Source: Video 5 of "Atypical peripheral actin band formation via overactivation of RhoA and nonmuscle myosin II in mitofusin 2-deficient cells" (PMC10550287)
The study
The authors ask how mitofusin 2 (Mfn2), a protein of the outer mitochondrial membrane, affects spreading, shape and migration of mouse embryonic fibroblasts (MEFs) in culture.

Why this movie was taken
It is part of a set of inhibitor tests on calcium/calmodulin-regulated enzymes. Four labelled panels: top left wild type + DMSO (vehicle), top right wild type + AIP, bottom left Mfn2-null + DMSO, bottom right Mfn2-null + AIP. AIP (40 µM) inhibits the kinase CaMKII. Cells were replated on a fibrinogen-coated µ-slide and imaged by phase contrast (20x), with no fluorescent marker. Coloured lines appear to be the tracks of individual cells followed to measure velocity. One image every 10 min; the printed clock runs from 00:00 to 18:00, read as h:min (caption: 17 h 50 min). Scale bar 50 µm.

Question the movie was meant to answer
How do wild-type and Mfn2-null cells spread and move with and without the CaMKII inhibitor?

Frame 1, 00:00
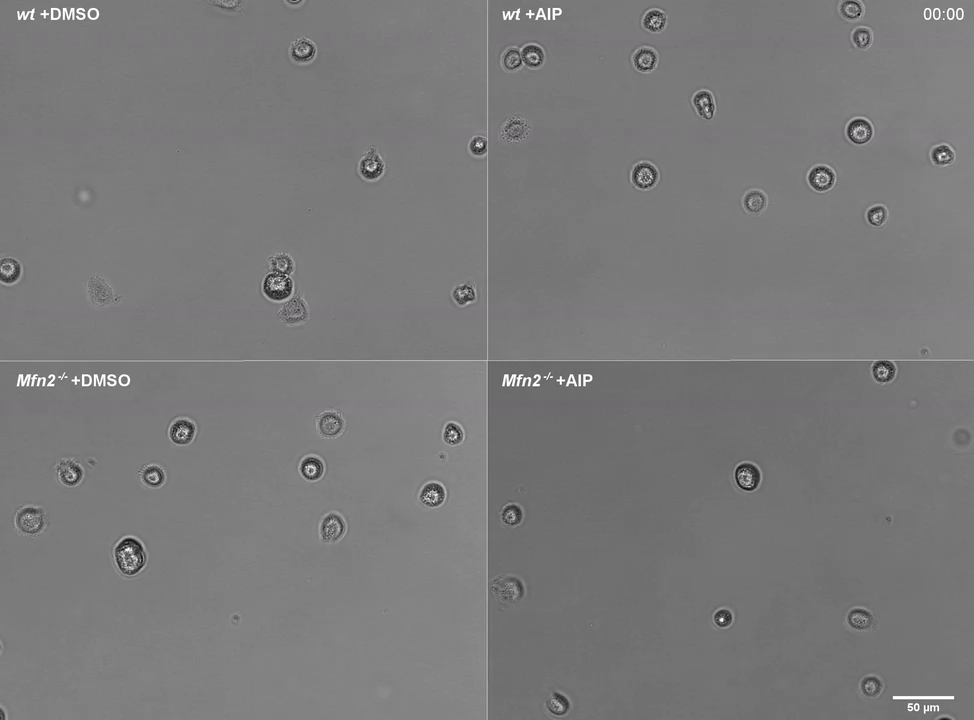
Fibroblasts that have just been replated must rebuild their grip on a surface. Integrins bind the fibrinogen coat, Arp2/3-driven actin pushes out lamellipodia, and myosin II pulls against new adhesions until the cell flattens, breaks symmetry and crawls. Calcium tunes this balance: calmodulin activates both myosin light-chain kinase, which raises contractility, and CaMKII, which can crosslink actin filaments (PMC6341221) and may affect adhesion turnover. Mfn2 fuses mitochondria and is proposed to hold them near the ER, although one electron-microscopy study disputes the tether (PMC3460865). Its loss could therefore disturb local calcium handling and over-activate such enzymes. AIP tests whether CaMKII carries that effect; if it does, inhibited Mfn2-null cells should behave more like wild type.

For now, most cells in all four conditions are still in the earliest stage of attachment: round, thick and strongly refractile, with no front or rear. A few have begun to spread, since thinning makes them faint in phase contrast and gives them ragged margins: two wild-type + DMSO cells, one wild-type + AIP cell and one Mfn2-null + AIP cell at the panel edge. This unevenness probably reflects differences in when each cell settled. No genotype or drug effect can be read yet, and no tracks are drawn, so this frame serves as the shared starting point.

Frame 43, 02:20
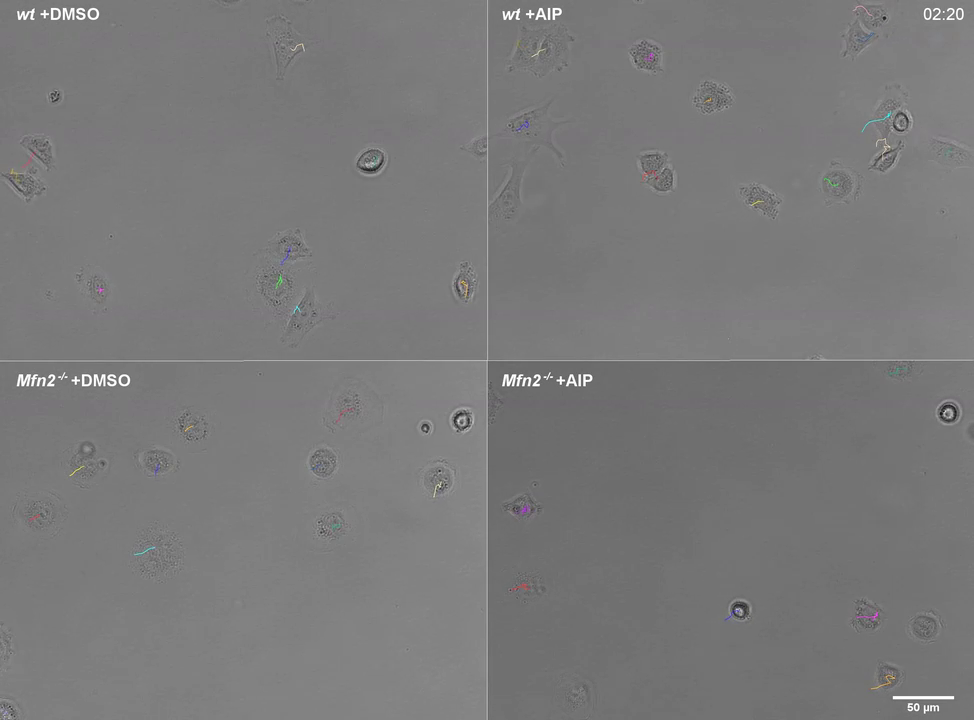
Most of the fibroblasts have now gripped the fibrinogen and flattened, and the genotypes are starting to differ in shape. Several Mfn2-null + DMSO cells spread evenly into discs, with a thin, smooth lamella around a granular centre. The largest flattened within about 40 min and has stayed broad without forming a clear front. Attachment and protrusion therefore work without Mfn2, but symmetry breaking appears to lag, probably because actin and myosin activity stays evenly distributed around the rim.

Many wild-type cells are already angular or elongated, and with AIP one extends long, branched processes, so inhibiting CaMKII does not block polarization. In Mfn2-null + AIP, two cells had flattened into thin discs by about 00:40, others are ragged or pointed, and two remain fully round. These cells can therefore attach and spread, but with so few of them, rescue cannot be judged.

One wild-type + AIP cell rounded up around 01:50, furrowed by 02:10 and is now two abutting cells, so it has divided. A spread wild-type + DMSO cell has also re-rounded, perhaps entering mitosis, though contraction or partial detachment is possible. Tracks are still too short to compare speeds.

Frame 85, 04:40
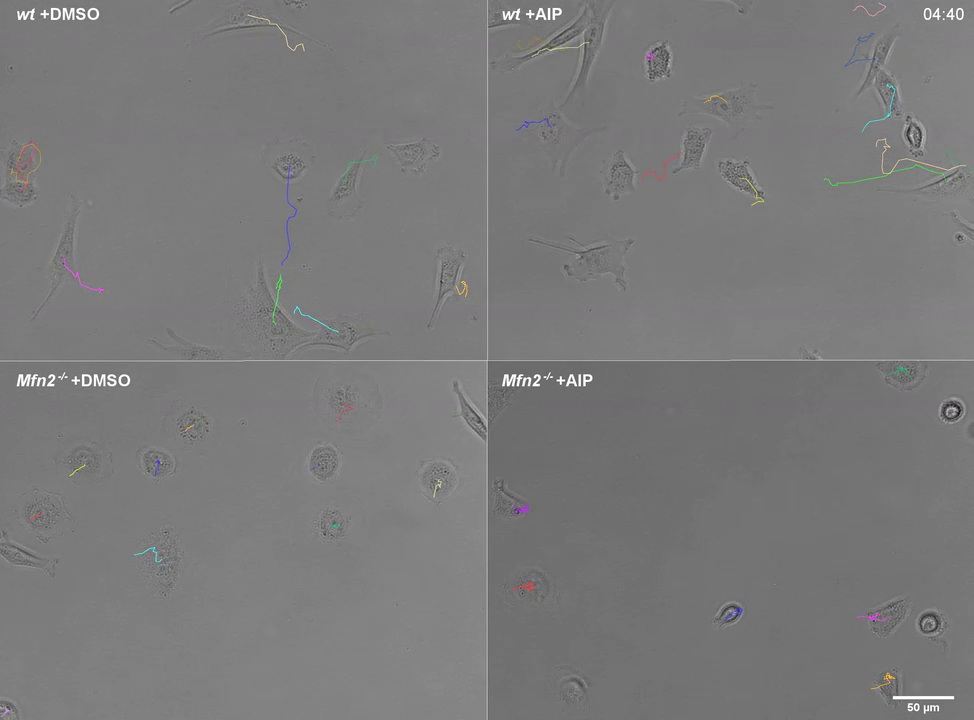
The wild-type fibroblasts have moved from spreading to directed crawling, while most Mfn2-null + DMSO cells remain stalled as discs. In wild type + DMSO, three clustered cells separate, and one travels roughly 65 µm away. Contact may have helped orient them, since fibroblasts often turn from a neighbour they touch. The re-rounded cell was indeed in mitosis: it divided by 02:40, and its daughters respread within about 20 min and moved apart.

Wild-type + AIP cells also elongate, trail long tails and migrate, and the daughters there separate, so CaMKII activity seems dispensable here. The longest track there crosses another cell's path, so its speed is uncertain.

Most Mfn2-null + DMSO tracks remain short, consistent with protrusion and traction balanced around the rim. Yet one late-spreading round cell became a spindle, and a second, untracked cell at the field edge elongated from about 02:30 and crawls in as a narrow spindle. Losing Mfn2 therefore does not abolish symmetry breaking. With AIP, a few null cells become wedge-shaped or pointed but hardly move; others stay round, so there is no clear motility rescue.

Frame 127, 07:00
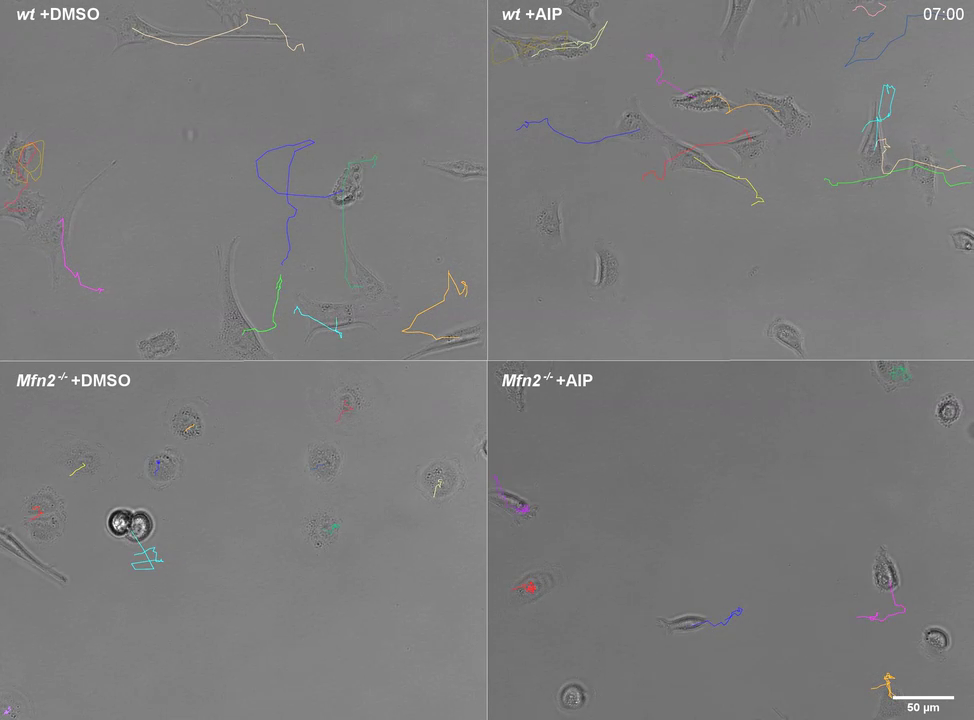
Wild-type fibroblasts now crawl and reorient, while undivided Mfn2-null + DMSO discs mostly stay in place. In wild type + DMSO, one cell travels about 100 µm; another touches a neighbour around 05:50-06:10, then reverses. That fits contact inhibition of locomotion, in which contact suppresses protrusion locally and a new front forms elsewhere.

Two Mfn2-null + DMSO cells divide. One disc rounds by 05:30, is two-lobed at 05:50 and has become two flat neighbouring discs by 06:20. A broad cell rounds by 05:50 and is two abutting cells by 07:00. Null cells can therefore contract and detach globally, probably through cortical myosin, so their stalling is more likely a failure to polarize these forces. Two wild-type + AIP cells also round and become dumbbell-shaped at 05:50. One yields two daughters by 06:20. In the other, one lobe draws out into a contorted finger and only a single flattened cell is left at 06:30, so its furrow probably regressed.

In Mfn2-null + AIP, a spindle-shaped cell and a wedge-shaped cell have now moved roughly 30-50 µm. This hints at partial motility rescue, but others remain round or stationary.

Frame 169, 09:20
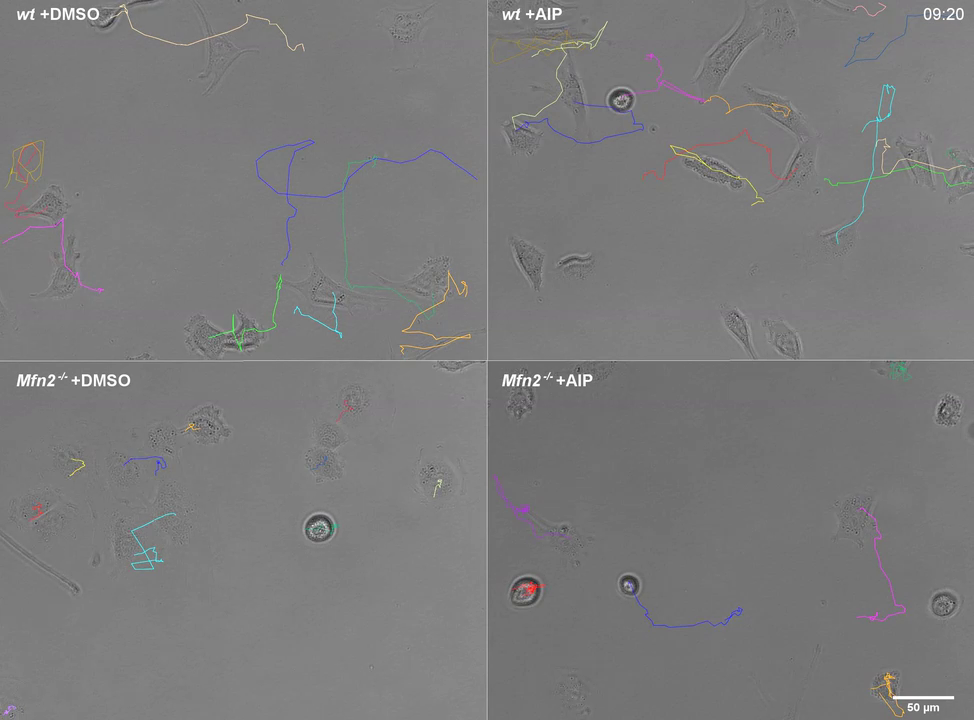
Cell division now drives much of the shape change in the Mfn2-null + DMSO cells, while crawling still separates the genotypes. The broad cell's division is complete: by 07:20 both daughters had flattened, within about 20 min of furrowing, as quickly as their mother first spread. In other work, adhesions and retraction fibres that persist through mitosis guide such respreading (PMC7614879). Two more discs become paired cells by 09:20, and a third has rounded. Losing Mfn2 therefore spares furrowing and respreading, although most undivided discs still hardly travel. One disc does shift roughly 30 µm late on, so the stall is not absolute.

In wild type + DMSO, a long-tailed cell rounds by 08:20, leaving a thin attached process, and its daughters are spread by 09:20. Wild-type + AIP cells keep migrating, one by about 100 µm.

In Mfn2-null + AIP, three cells move a further 45-70 µm, strengthening the hint of partial rescue. CaMKII inhibition may ease adhesion turnover or polarization. One of these movers rounds at 09:00, and a long-stationary disc beside the edge rounds at 09:10, perhaps entering mitosis.

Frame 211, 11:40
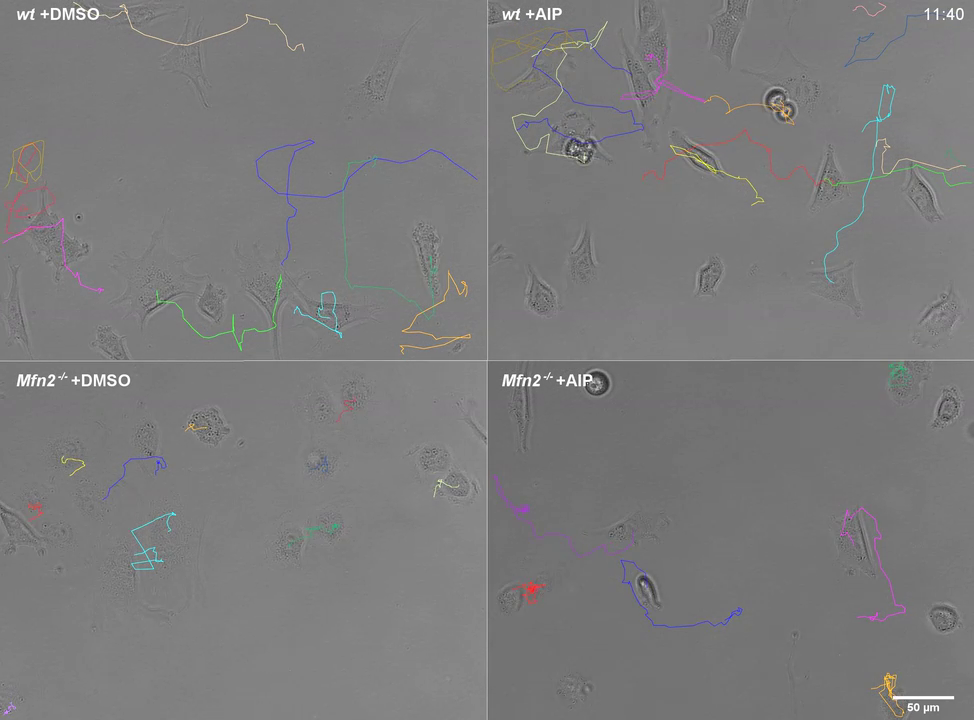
Fibroblasts treated with the CaMKII inhibitor keep entering division in both genotypes, but not every furrow holds. In Mfn2-null + AIP, the stationary disc that had rounded splits by 09:30. One daughter flattens within about 20 min, while the other stays round until about 10:40. Neither Mfn2 nor, apparently, full CaMKII activity is needed for furrowing. In wild type + AIP, one cell is furrowed from 09:40 to 10:00, but its lobes merge and it respreads as a single cell by 10:20. Another separates cleanly into two by 10:50, and two later pairs are still refractile. A further cell stretches a tail of about 50 µm, then pulls it in by 11:30, so rear adhesions can also release, probably under myosin tension.

In Mfn2-null + DMSO, two more cells divide and flatten again within 20-40 min. One daughter pair ends up about 40 µm apart, but most discs gain little distance, apart from one that shifts about 35 µm.

The small rounded null + AIP cell respreads as a single spindle without furrowing, so it had probably partly detached. It nears a migrating neighbour, then turns back, possibly through contact inhibition. That neighbour covers about 50 µm, and an angular cell narrows into a spindle. Partial rescue of polarity looks more plausible, though few cells are visible.

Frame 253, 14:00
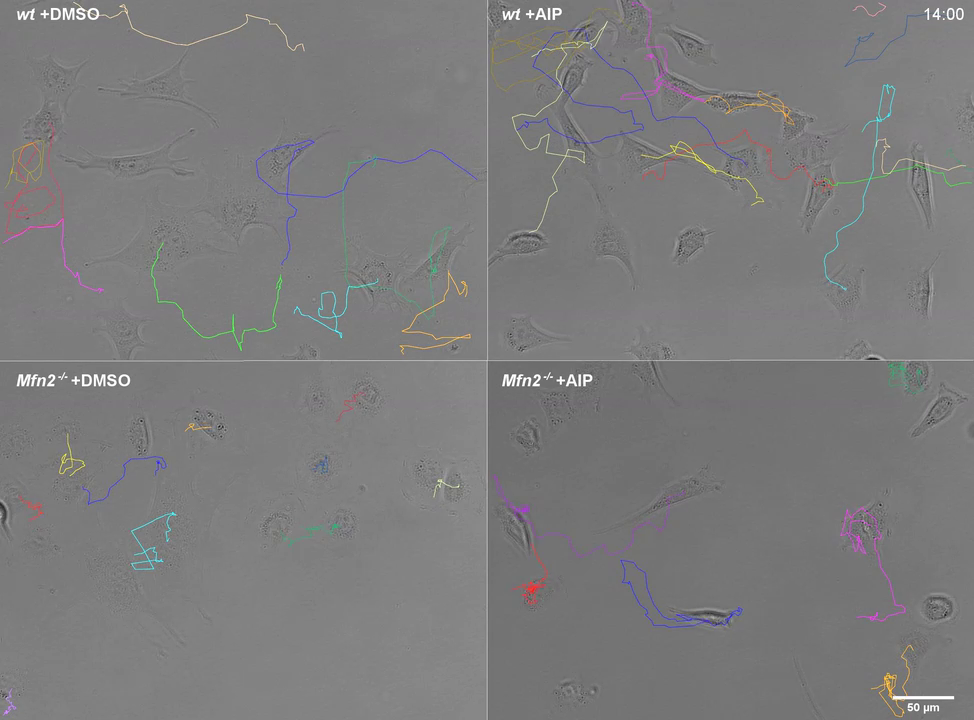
Several Mfn2-null + AIP fibroblasts are now crawling steadily, strengthening the case for partial rescue. Two spindle-shaped cells each shift about 60 µm. One daughter of the 09:30 division elongates and leaves its disc-shaped sister, moving about 50 µm, and a cell that had been round since the start becomes a wedge with a tail by 13:00. One spindle rounds briefly near 12:20, then re-extends as a single cell along its old path, so partial detachment seems likelier than mitosis. Another null + AIP cell, round since 11:00, becomes two-lobed at 12:00 and has given two spread cells by 12:30. A polarized neighbour is fully round by 12:40 and stays so for about 40 min, as in mitosis. It respreads by 13:50 within one outline, so whether it has divided is still unclear.

Most Mfn2-null + DMSO discs still barely travel, although one rounds, divides at 12:10 and reflattens by 12:30. In wild type + AIP, one refractile pair respreads as two linked cells that part by 13:50. From the other, I can resolve only one flattened cell, which then moves about 70 µm, so polarity returns soon after rounding. Wild-type + DMSO cells also keep dispersing. CaMKII may therefore restrain polarization mainly when Mfn2 is missing, but numbers are small.

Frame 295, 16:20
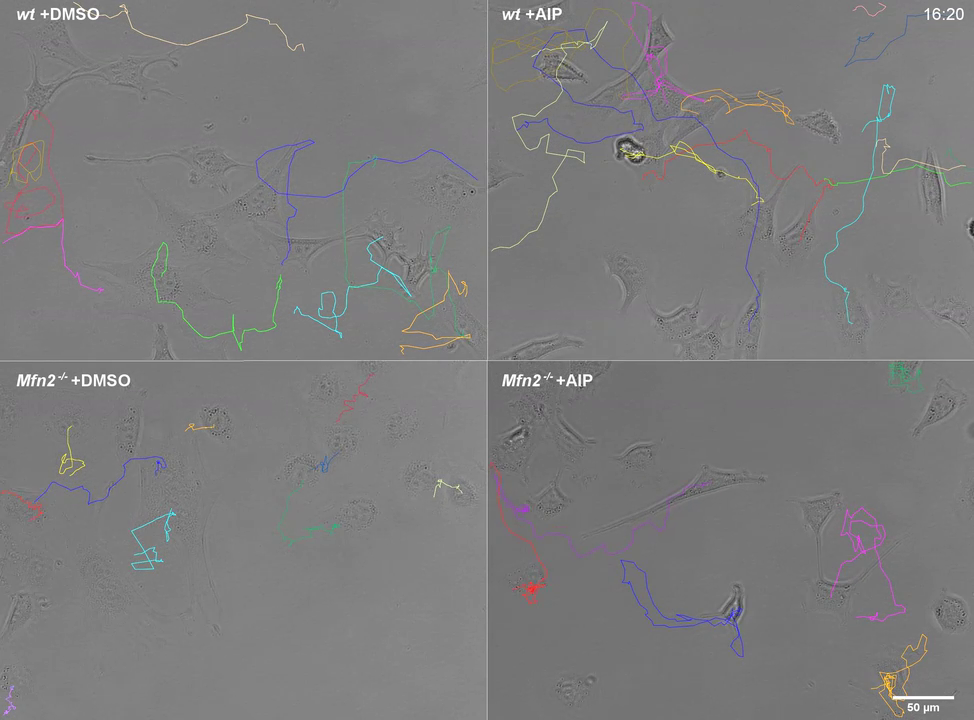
The fibroblasts now show that the Mfn2-null + AIP cell that rounded at 12:40 produced two cells. Its single outline pulls into two bodies between 14:20 and 15:10, with no other cell arriving. A thin bridge still joins them at 16:20 as they crawl apart. I saw no clear furrow, so traction may have completed a late separation. Another null + AIP cell is fully round by 14:50, forms two refractile daughters by 15:50 and is respreading at 16:20. Wild-type + DMSO cells complete two divisions, one going from rounded to flattened daughters within about 40 min. A Mfn2-null + DMSO disc also divides, furrowing at 14:50 and flattening by 15:20. A wild-type + AIP cell stays round from 15:30 to 15:50, then becomes two-lobed.

The longest excursion is by a wild-type + AIP cell, which covers about 130 µm, mostly before 15:30. Among null + AIP cells, the daughter that left its sister moves another 75 µm to the field edge, and a spindle advances then reverses. Both cells from the 12:40 rounding are polarized again, so rounding erased their front-rear axis only temporarily.

Two Mfn2-null + DMSO cells shift roughly 45 µm, and the two daughters of the broad cell have become long and polarized. The stall is therefore partial, and the suggested rescue is a difference of degree.

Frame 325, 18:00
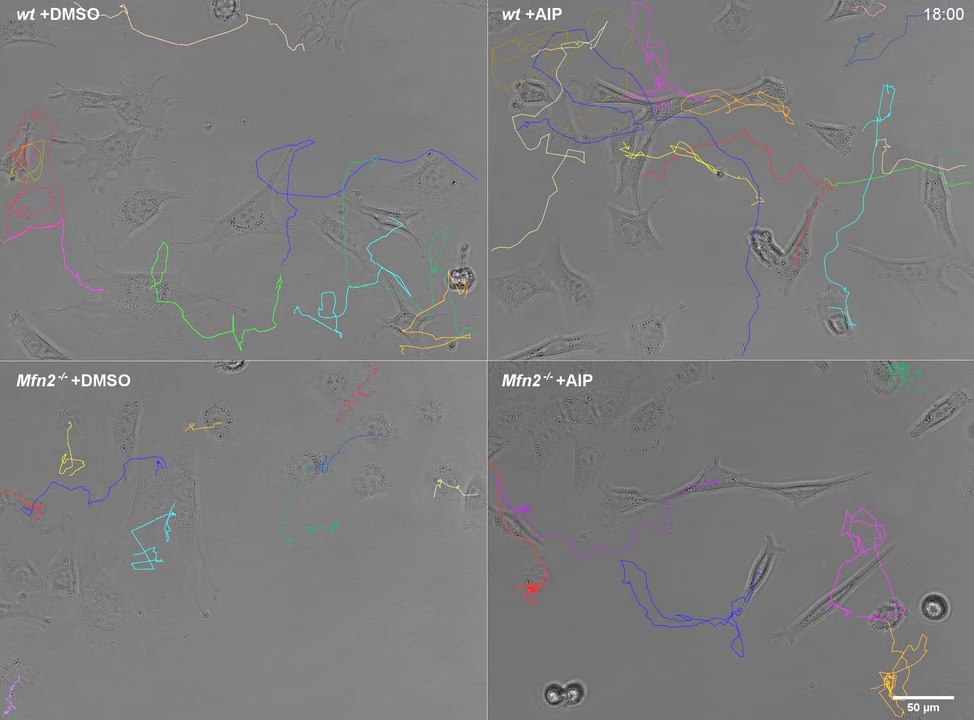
Division and crawling are still alternating in the AIP-treated fibroblasts as the movie ends. In wild type + AIP, the two-lobed cell flattens by 16:50. A migrating cell then rounds by 17:00, furrows by 17:40 and is respreading as two cells by 18:00. An elongated neighbour becomes a refractile pair within about 20 min, probably also dividing, but by 18:00 its halves have drawn into one elongated mass, so completion is uncertain.

One long-stationary Mfn2-null + AIP disc rounds by 17:20 and is two-lobed by 17:50, while another has just become spherical, perhaps entering mitosis. Other null + AIP cells stay strongly polarized. The two cells from the 12:40 rounding have lost their bridge: one narrows into a spindle and meets another cell end to end, and its partner stretches to roughly 120 µm. A formerly reversing spindle moves about 40 µm in a new direction.

Most Mfn2-null + DMSO discs remain near their starting sites, though one shifts about 35 µm. Over the whole movie, six tracked null + AIP cells have drawn about 1,400 µm of path, against about 670 µm for ten null + DMSO cells. This suggests that inhibiting CaMKII partly restores polarity and motility in null cells, with little obvious effect on wild-type crawling. Mfn2 loss may therefore over-activate CaMKII through calcium, but calcium and kinase activity were not imaged here.

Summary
Fibroblasts replated on fibrinogen must attach, flatten, break symmetry and then crawl by coupling actin protrusion at the front to myosin-driven release at the rear. At 00:00 most cells in all four conditions were round. By 02:20 most had spread, and the genotypes began to differ. Many wild-type cells became angular or elongated, while Mfn2-null + DMSO cells often flattened into discs without a clear front. By 04:40 wild-type cells crawled and trailed tails, with or without AIP. Most null discs gained little distance, although one covered more than 100 µm net by 18:00 and a few null cells became spindles. Several null + AIP cells polarized slowly, travelled from about 07:00, and were long spindles by 14:00-18:00. Division occurred in every condition, in null + DMSO by 05:50 and null + AIP by 09:30, so rounding, furrowing and respreading need neither Mfn2 nor, apparently, full CaMKII activity. The null defect therefore lies mainly in polarization and sustained crawling, rather than in attachment or general contractility.

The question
The movie answers this partly. Wild-type fibroblasts spread, elongate and migrate, and AIP causes no obvious loss of any of these (04:40, 09:20, 14:00). Mfn2-null + DMSO cells spread, but mostly as discs with short tracks. With AIP, null cells elongate and travel farther: by 18:00 the drawn path averages roughly 230 µm per tracked cell, against about 70 µm with DMSO, with most of the gain after 07:00. In the companion movie of CaMKII constructs, null cells with dominant-negative CaMKII also draw more path than vector controls (about 1,400 against 820 µm per field), which supports partial rescue. Faster initial spreading is not evident, since some null + AIP cells flatten early but others stay round for hours. The evidence is one field per condition, with only six null + AIP tracks; round null + AIP cells and spindle-shaped null + DMSO cells went untracked. Wild-type tracks often end when cells leave the field. CaMKII activity and calcium were not measured, so velocity needs pooled replicates.

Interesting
1. Some AIP-treated cells retrace their own paths. A null spindle returns along its route by 14:00, and wild-type tracks shuttle back and forth, although a wild-type + DMSO cell also reverses. Rear adhesions or deposited matrix may guide reversals, or inhibition may weaken commitment to one front. The retracing is clear, but its cause is a guess. Compare persistence across conditions and image paxillin and deposited fibronectin.

2. Most daughters respread within about 20-40 min, though one null + AIP daughter stayed round for about 70 min, and it was from this pair that one cell later crawled away. The broad null + DMSO cell's daughters also became long and polarized. Division may supply an axis that undivided null cells lack. I am confident about the timing but unsure about the axis. Track integrins through mitosis and compare polarity in divided and division-blocked cells.

3. Some divisions end abnormally. Two wild-type + AIP cells furrow and then respread as one (05:50-06:30, 09:40-10:20), and a rounded null + AIP cell respreads in one outline before pulling into two bridged cells (12:40-16:20). No failed furrow was seen among eight null + DMSO divisions. However, a similar collapse appears in untreated wild type in the companion movie, so a CaMKII effect is only a possibility. Score furrow regression and binucleate cells with chromatin and midbody markers, a control peptide and CaMKII knockdown.

